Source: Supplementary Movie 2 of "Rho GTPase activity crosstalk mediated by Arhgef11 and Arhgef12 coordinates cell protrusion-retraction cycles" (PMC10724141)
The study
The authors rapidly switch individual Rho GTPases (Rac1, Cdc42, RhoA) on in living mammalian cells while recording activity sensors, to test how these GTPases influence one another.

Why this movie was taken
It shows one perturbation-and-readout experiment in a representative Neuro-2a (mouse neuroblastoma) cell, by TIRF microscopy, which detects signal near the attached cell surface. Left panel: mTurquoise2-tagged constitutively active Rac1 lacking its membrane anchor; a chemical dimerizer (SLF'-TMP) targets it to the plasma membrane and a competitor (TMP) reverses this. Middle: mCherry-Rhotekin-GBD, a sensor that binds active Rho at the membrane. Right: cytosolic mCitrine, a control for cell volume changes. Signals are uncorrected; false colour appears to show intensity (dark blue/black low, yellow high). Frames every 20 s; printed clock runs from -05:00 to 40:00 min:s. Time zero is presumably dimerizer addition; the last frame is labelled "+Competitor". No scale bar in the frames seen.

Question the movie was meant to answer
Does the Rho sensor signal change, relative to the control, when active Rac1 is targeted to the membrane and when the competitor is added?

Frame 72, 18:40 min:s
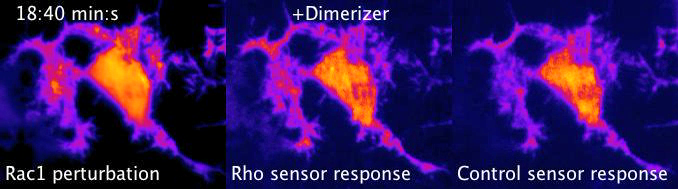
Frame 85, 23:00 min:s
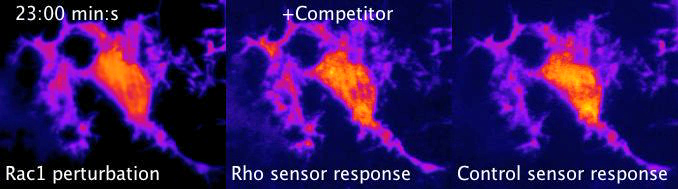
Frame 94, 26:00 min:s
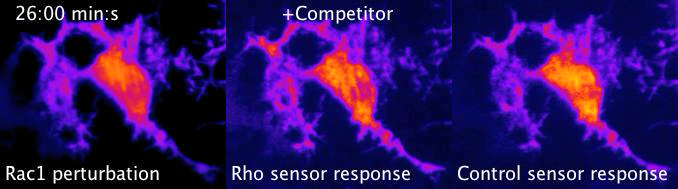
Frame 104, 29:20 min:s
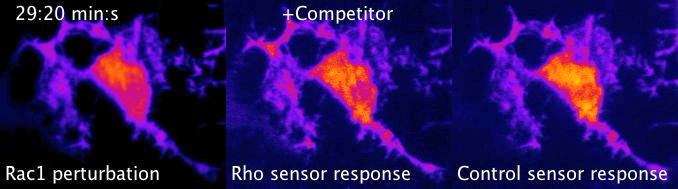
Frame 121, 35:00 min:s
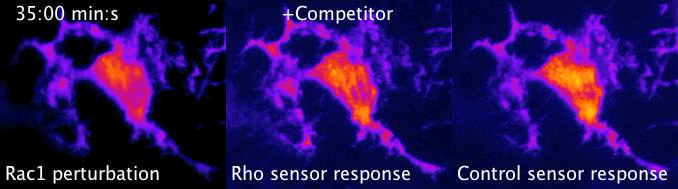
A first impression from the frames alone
A slit in the thin membrane rounds into a stable hole ringed by Rho sensor, and later becomes the gap that isolates the lower branch. Frames: a narrow slit is visible in Rac1 at about 18:00 to 19:20, before competitor. From about 20:40 to 27:00 a rounded hole sits at nearly the same place, and in the Rho sensor around 24:20 to 27:00 it looks bordered by a ring. By 34:40 to 35:00 the middle of the network has opened at about this place. Inference: a weak spot made during spreading may set where the membrane later separates, and Rho at the rim could reflect a contractile border. Known: holes in thin cells can be bounded by actin or actomyosin rims. An open hole with membrane around it would also look like a ring with no special Rho activity. The notes mention gaps but not this sequence.

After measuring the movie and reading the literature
A lasting membrane gap, without a Rho ring
In one nerve-like tumour cell, a small thin spot in a spread sheet keeps its place while its depth rises and falls, but its apparent ring of active Rho is just surrounding cell material, because the control dye shows the same ring.

What cannot be tested comes first. There is one spot in one cell, with no membrane, actin or myosin marker and no inhibitor, so neither the cause of the gap nor any mechanical role can be established.

The spot is real. It lies at the same place in the Rac1, Rho and control panels, deeper than most texture of the nearby lobe, and the channels rise and fall together. It is 5-8 pixels wide, about 1-1.6 um by my reading of the Fig. 2b bar. Yet a contrast measure that does not need a closed rim does not place it beyond the 95th percentile of other lobe sites, some near outer edges, so it is not shown to be unusual.

The sequence is partly right. A slit-like form near 18-19 min and a rounded one near 23-26 min occupy one place, and contrast never vanishes between them; my earlier statement that it refilled is withdrawn. But a rounded opening already exists at about 15-16 min, before the slit, and the area is dark before dimerizer. Control frames show it between a strand and a patch present from the start. Incomplete filling of this seam by Rac1-driven spreading is my inference.

The Rho ring fails its test. The control shows the same ring. The rim's Rho/control ratio is 1.18-1.24, below the lobe medians of 1.31-1.39, and below 7 of 8 and 8 of 9 non-overlapping annuli in the two windows. It is also low at baseline. A synthetic 20% rim excess reaches only about the 71st-74th percentile, so a smaller excess would be missed. Around the late notch the ratio is ordinary. This meets the reader's own refutation condition.

The late gap includes the spot, but the link to the lower branch thins 7-9 pixels to the right and weak signal still bridges it. Whether the spot set that site is untested.

Movie 1's single Rac1 cell has gaps between actin-rich flaps, judged by eye. Movie 5 shows no internal hole in 152 frames but has no thin network.

The text passages read, Figs 1-3 and Supplementary Figs 1-2 do not mention or plot this spot. The nearest opened paper, PMC5490010, shows true transcellular tunnels with actomyosin cables; this movie shows no such rim. Nothing new is established: the ring is ordinary signal around a dark centre.

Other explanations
A. Rho-driven contractile rim (the reader): about 3%. For: ring visible in Rho. Against: equal control ring, rim ratio below 7 of 8 and 8 of 9 non-overlapping annuli. A small excess, or one below resolution, is not excluded.
B. Weak spot sets where the sheet separates: about 15%. For: the dip persists at one place and the late notch includes it; my earlier point that it refills is withdrawn. Against: the limiting strand thins 7-9 px away, the branch is not shown to be isolated, one event only; overlap of place is not cause.
C. Membrane lifted out of the evanescent field rather than perforated: about 45%, compatible with the best explanation. For: control floor 18.8 at frames 89-94 against 7.2 in the cell-free gap. Against: blur from bright surroundings gives the same.
D. Pure image artefact (noise, compression, shift): about 3%. Against: three channels agree (r 0.81-0.91), offsets at most 0.4 px.

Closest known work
Nearest: PMC5490010 (opened): micron-scale transendothelial tunnels ringed by an actomyosin cable and resealed by lamellipodia-like membrane. Same: opening in a thin cell. Different: endothelial cells, RhoA inhibited, F-actin and myosin measured at the rim; here no rim enrichment and no proof of perforation.
PMC8185649 (opened): WAVE complex at tunnel edges that reseal. Different cell type and marker.
PMC10724141 (source, opened): Rho rises during retraction of outer edges of A431 cells.
PMC10959525 (search opening only): toxin-induced tunnels and caveolin-1.
Left as new: nothing established; only an unexplained dip at one place in one Neuro-2a cell.

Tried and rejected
Enclosed-hole depth as proof of refilling: rejected, because it also falls when the spot opens to an edge; local contrast shows a dip throughout. Dense overlapping annuli as an independent sample: replaced by non-overlapping ones, where 1 of 8 and 1 of 9 are lower than the rim. Rim versus same-brightness pixels: lower in 5 of 5. Rim time course: rim below lobe at all 16 sampled epochs, including baseline (0.90 against 1.08), so it is a standing property of the place. Late notch: ordinary ratio. Local contrast against 70 lobe sites: the spot is not beyond the 95th percentile; that comparison is contaminated by outer edges and does not establish uniqueness. Max-min path test: thinning, not disconnection. Ratios come from inverted display colours and are uncalibrated. Not possible here: F-actin, myosin and membrane markers, ROCK inhibition, raw data.

